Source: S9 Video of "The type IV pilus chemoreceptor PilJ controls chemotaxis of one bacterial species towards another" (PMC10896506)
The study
The authors delete or alter parts of the Pseudomonas aeruginosa Pil-Chp pilus chemosensory system, including its putative receptor PilJ, and film single cells near Staphylococcus aureus to test how surface movement relates to S. aureus secreted signals.

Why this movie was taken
In earlier work, flagella may have complicated the reading of a pilJ deletion mutant. This strain lacks both pilJ and flgK (flagellar hook), so flagella-mediated motility is not available. It is grown in coculture with wild type S. aureus (cocci; P. aeruginosa are rods) between a coverslip and an agarose pad. Single panel, phase contrast, 100x oil objective, no fluorescent marker. Images were acquired every 1 s; the movie shows every 40th (nominally 40 s per frame). The printed clock (h:min:s, apparently time since inoculation) runs from 3:00:00 to 5:16:00. The caption gives a duration of 1 h 15 min, which does not match the clock, so the identification is not fully certain. Scale bar 10 µm.

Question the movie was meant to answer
Without PilJ and flagella, do P. aeruginosa cells move, how is their group arranged over time, and is there any directional response to S. aureus?

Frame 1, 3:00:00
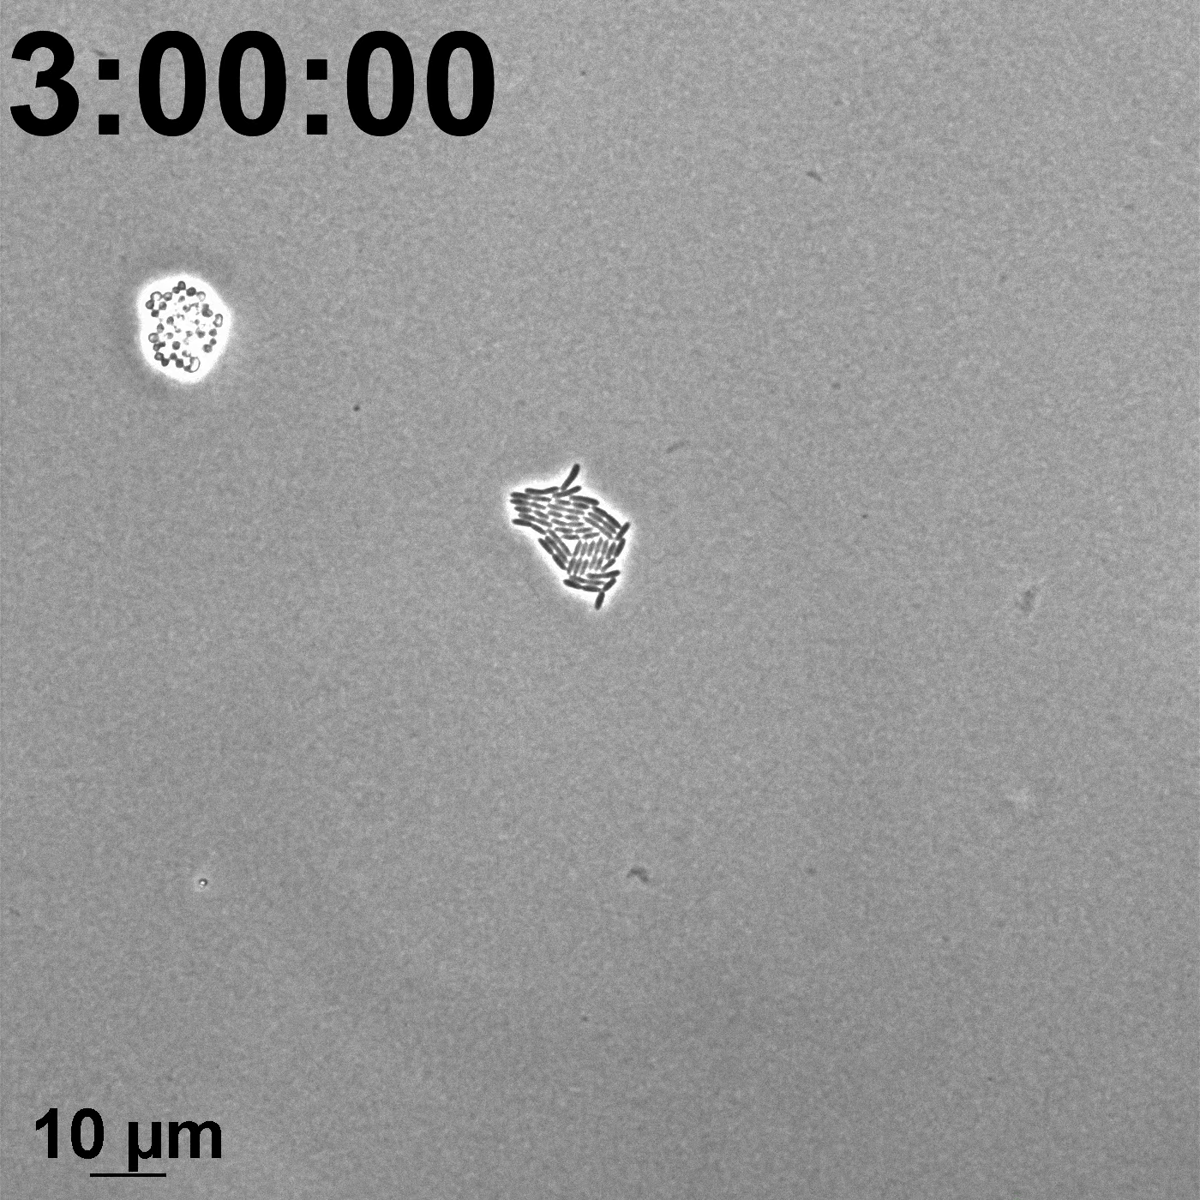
Two bacterial species share the thin space between coverslip and agarose, where a cell can travel only by pulling itself along the surface, by being pushed by growing neighbours, or by being carried in liquid. *P. aeruginosa* normally crawls by twitching: type IV pili extend from a pole, attach and retract. The Pil-Chp system tunes this machinery, with PilJ as its putative receptor, acting through the kinase ChpA on pilus regulators and cAMP. In other work, loss of PilJ leaves cells almost unable to twitch, because this signalling also supports pilus function [PMC12632253]; yet a *pilJ* mutant with flagella still appeared to move toward *S. aureus* [PMC6910820]. These rods lack PilJ and the flagellar hook, so swimming is excluded and any self-propelled movement should depend on pili. The test is whether they still move, disperse or bias their travel toward the cocci.

At 3 h the *P. aeruginosa* are still one microcolony, a single layer of a few dozen rods, probably descended from one or a few founders. Neighbouring rods lie side by side in aligned patches, as growth and division under confinement tend to produce; a few edge cells jut outward, but none has separated. The *S. aureus* form a compact cluster about 12 µm across, roughly 40 µm away edge to edge. Secreted factors could plausibly diffuse that far, but one frame shows neither a gradient nor movement.

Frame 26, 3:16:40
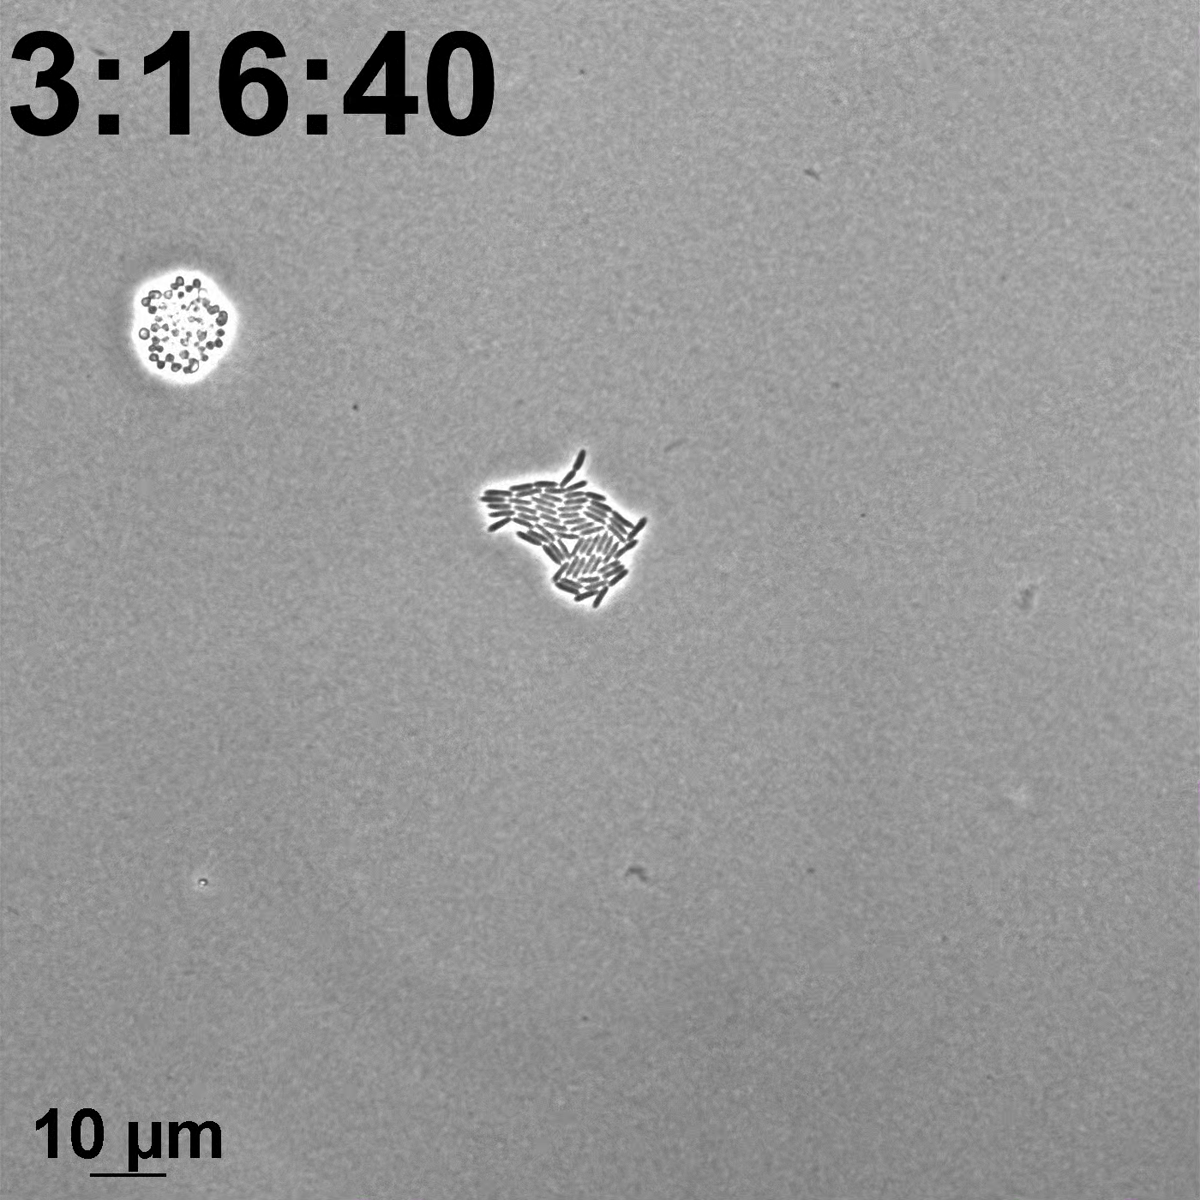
The *P. aeruginosa* microcolony is spreading mainly by growth: rods elongate and divide, and as the group gains cells they push their neighbours outward. The side nearest the cocci advances about 3 to 4 µm in under 17 minutes, steadily and without jumps. Twitching cells in other studies can cover that distance in minutes or less. The opposite flank also moves out by 2 to 3 µm, so the small excess toward *S. aureus* is weak evidence of attraction. The rods on the leading side already lay lengthwise along that direction, and their elongation alone would push the edge that way.

The rod jutting from the upper edge lengthens and now looks like two cells end to end, probably a division. Another rod has splayed out from the edge facing the cocci, which either crowding or a brief pilus pull could cause. No cell has left the group. The *S. aureus* cluster also enlarges in place, so both species are growing and the cocci probably keep secreting.

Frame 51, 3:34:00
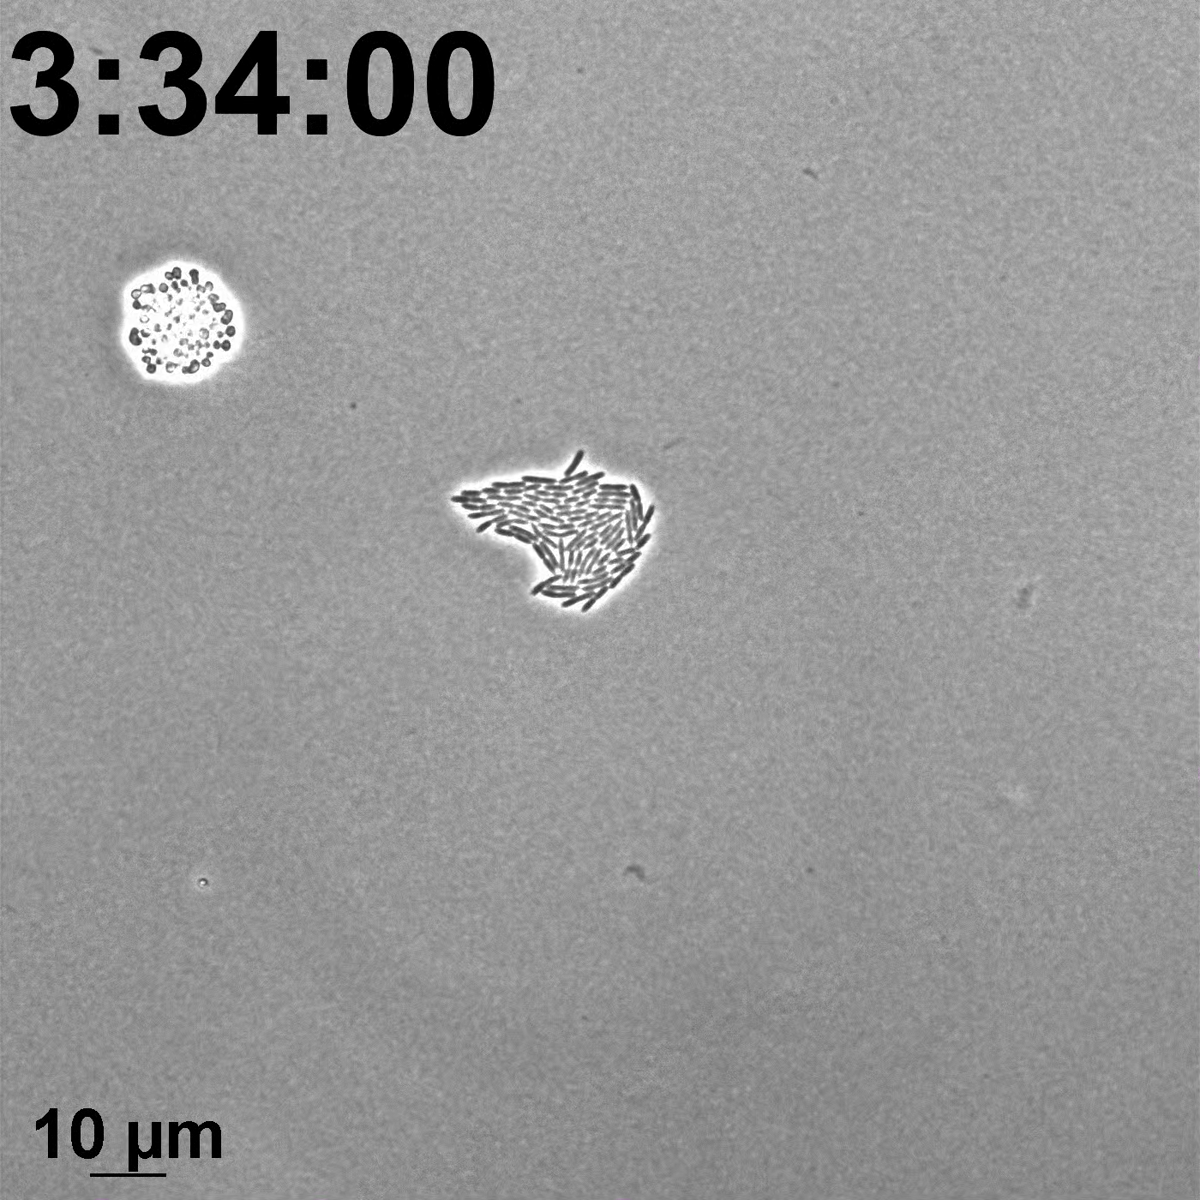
The *P. aeruginosa* microcolony is still enlarging mainly by growth, and chains of aligned rods extend it along their shared axis. The lobe nearest the cocci sharpens into a wedge whose tip moves about 3 µm in 17 minutes, as slowly and steadily as before. The far side keeps pace: its upper corner fills out by up to about 3.5 µm, although the part directly away from *S. aureus* moves only 1 to 2 µm. Expansion at both ends gives no clear sign of attraction, and the wedge tip follows the rods' long axis, roughly 30° off the direct line to *S. aureus*, as growth would predict.

One change is quicker. Within about three minutes, the inner rod of the jutting end-to-end pair folds into the edge and its partner draws inward about 1 µm. Elastic buckling, cell-cell adhesion or a brief pilus retraction could each do this. Rods that projected from the far flank later lie along it, rounding that edge.

Still no cell separates. The *S. aureus* cluster expands in place, so growth of both species narrows the gap to about 33 µm.

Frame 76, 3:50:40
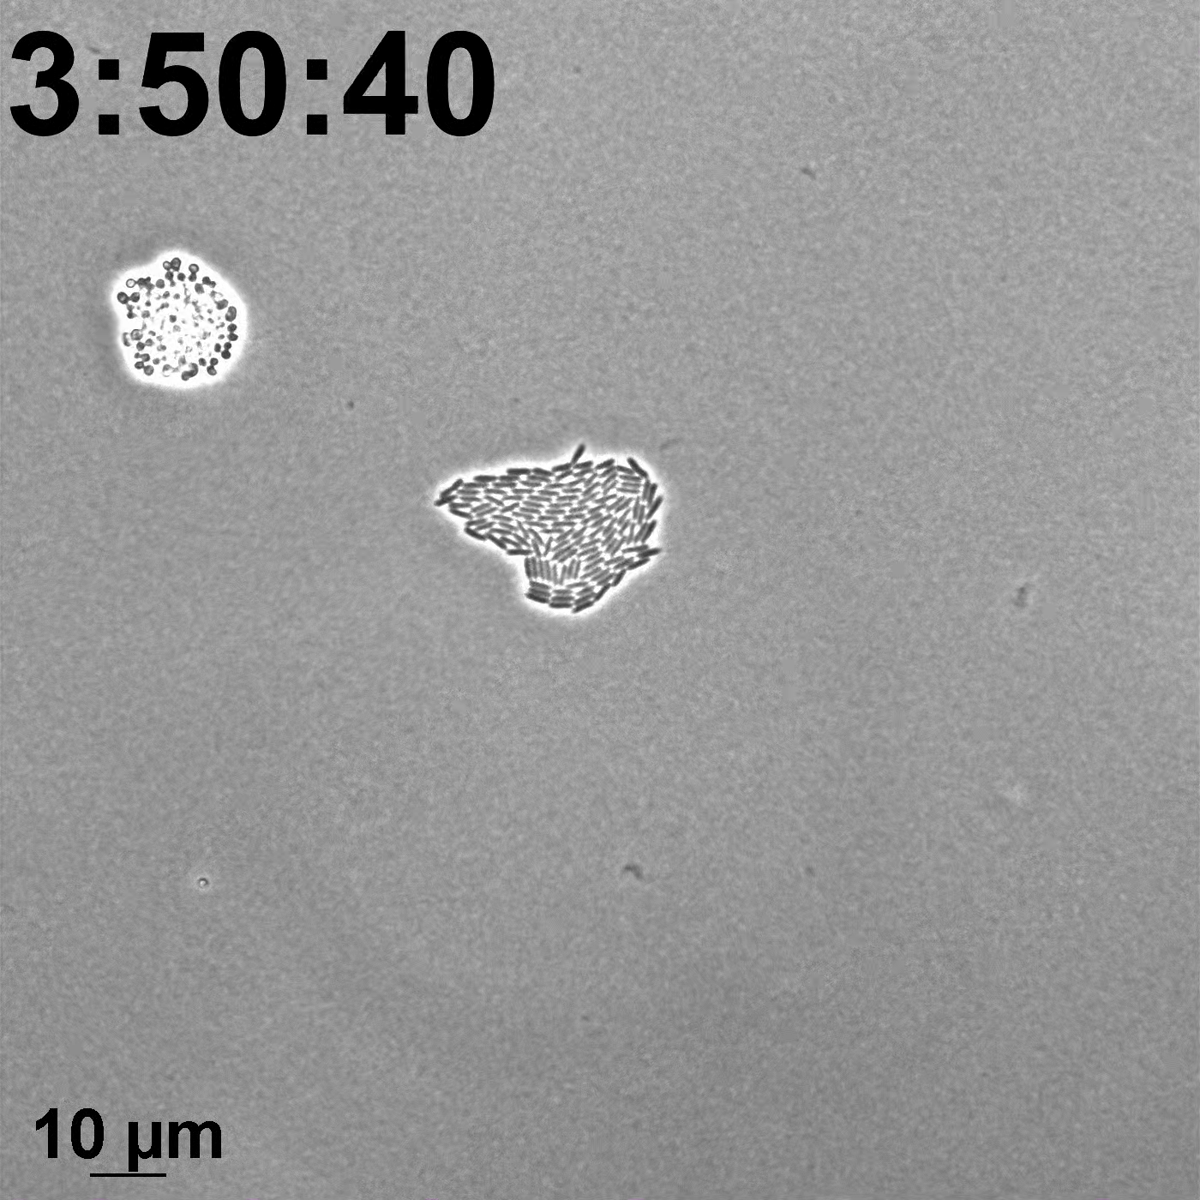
The *P. aeruginosa* microcolony grows on most sides at once and becomes more compact rather than sending out cells. The bay between the wedge and the lower lobe partly fills as rods on both sides lengthen and divide, while the largest gain of ground is at the upper corner away from the cocci, which moves out by about 3 µm. Between about 3:39 and 3:45, rods at the lobe's tip swing round, and the lobe becomes blunt, with a short row of rods standing side by side. Growth pressure from behind probably turned them, although pilus pulls or cell-cell adhesion could contribute.

The wedge facing the cocci advances only about 2 µm, slower than before, and near the end its leading rods tilt obliquely, their outer poles turned away from the direct line to *S. aureus*. This weakens the case for attraction and fits mechanical crowding. The jutting rod stays attached while the growing edge rises around its base, and no cell leaves.

The *S. aureus* cluster reaches about 18 µm, bulging mostly on the side away from the rods. The gap narrows to about 31 µm.

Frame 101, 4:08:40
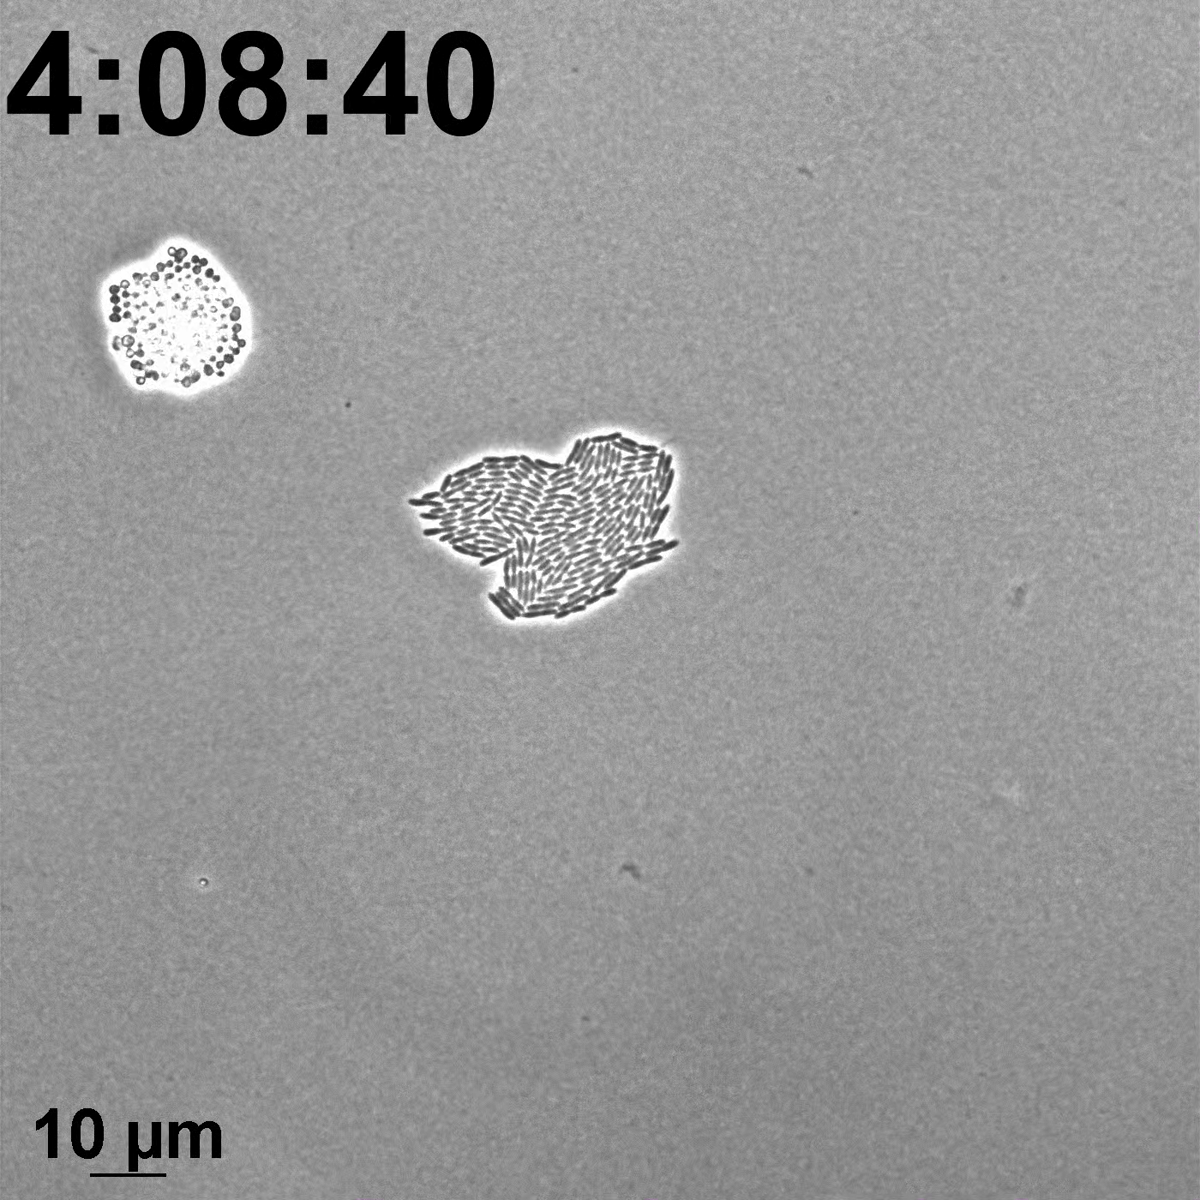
The *P. aeruginosa* microcolony is still expanding by growth, and because its aligned patches elongate along different axes, it bulges into three lobes. Rods opposite the wedge, on the upper side, raise a rounded shoulder by about 4 µm, leaving a notch where it meets the wedge. The jutting rod stands out until about 4:00, then no longer projects as the growing edge takes it in, as crowding would predict.

The wedge gains 3 to 4 µm, regaining its earlier pace, and its leading rods now splay like short fingers, still touching the group. The tip heads along the rods' long axis, about 40° off the line to *S. aureus*, so a directional response is still not evident. After about 4:05, the small stack at the lower lobe's tip tilts together within three minutes, probably turned by rods growing behind it, though pilus pulls cannot be excluded.

No cell separates. The *S. aureus* cluster reaches about 20 µm, and the gap falls to about 28 µm.

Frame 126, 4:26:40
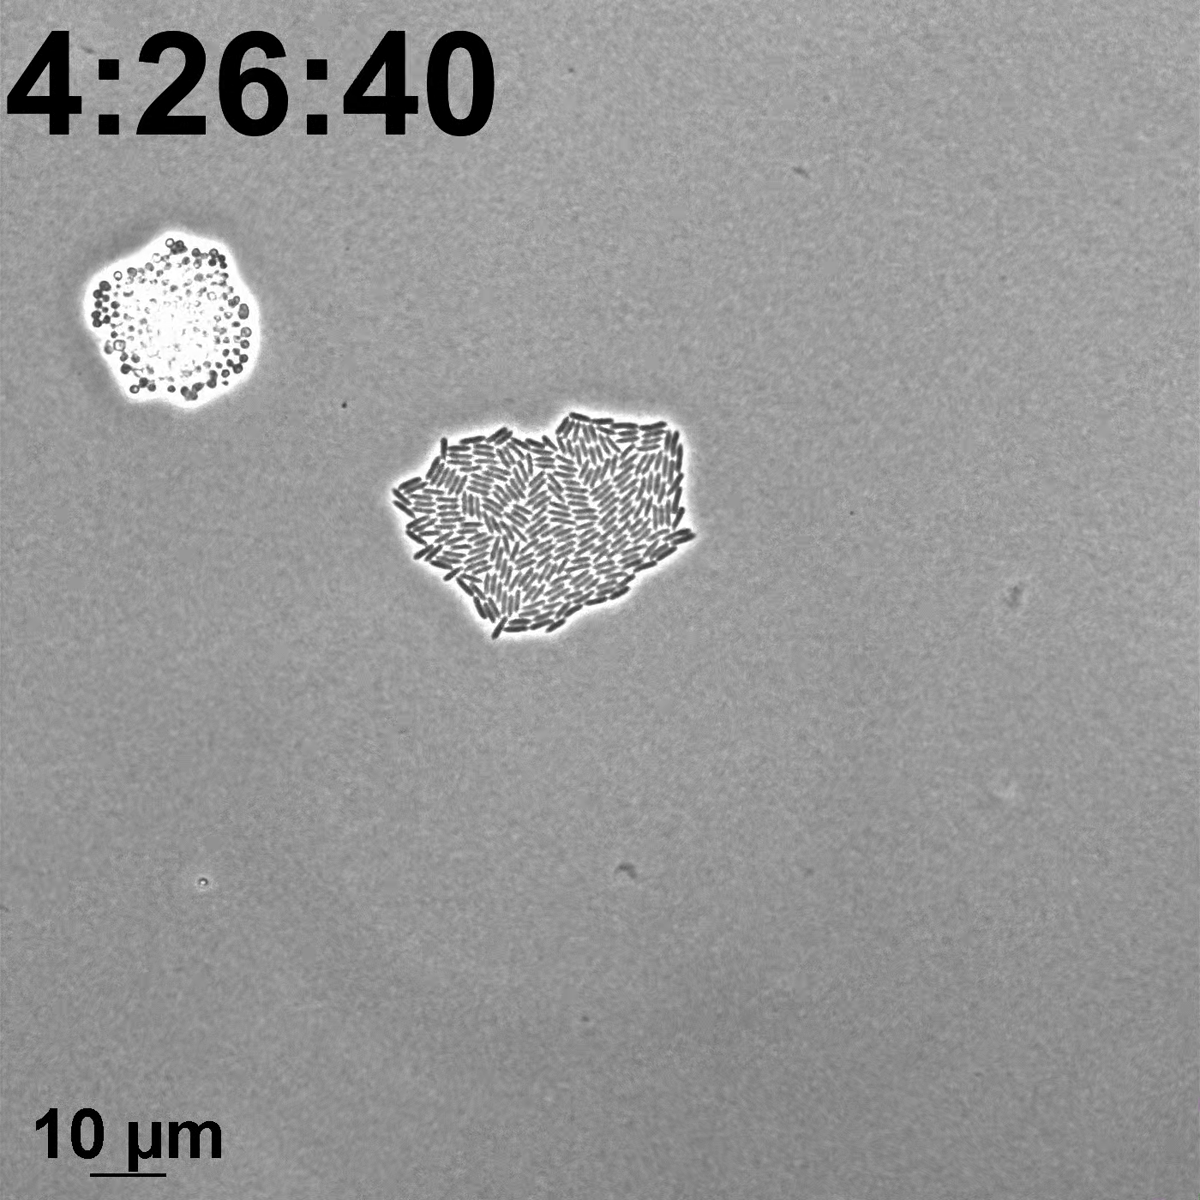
The *P. aeruginosa* microcolony keeps expanding by growth, but its long-range alignment is breaking down. From about 4:14, rods in the wedge, until now nearly parallel, turn across one another into small patches at steep angles. Elongating rods squeezed end to end would buckle this way; weak pilus pulls could add to it, and the rods' looser packing now leaves that open.

Reoriented rods push the edge into the hollows between lobes. The wedge's upper side rises, making the notch shallower, and the lower lobe's stack merges into a rounded edge. The remaining bay below the wedge closes mostly after 4:23, quicker than the general spread, so local rearrangement probably adds to growth there.

The wedge tip advances about 3 µm, this time roughly toward *S. aureus*, but the other flanks gain 2 to 3 µm as well, as undirected expansion predicts. No cell leaves. The *S. aureus* cluster reaches about 23 µm, and the gap falls to about 25 µm.

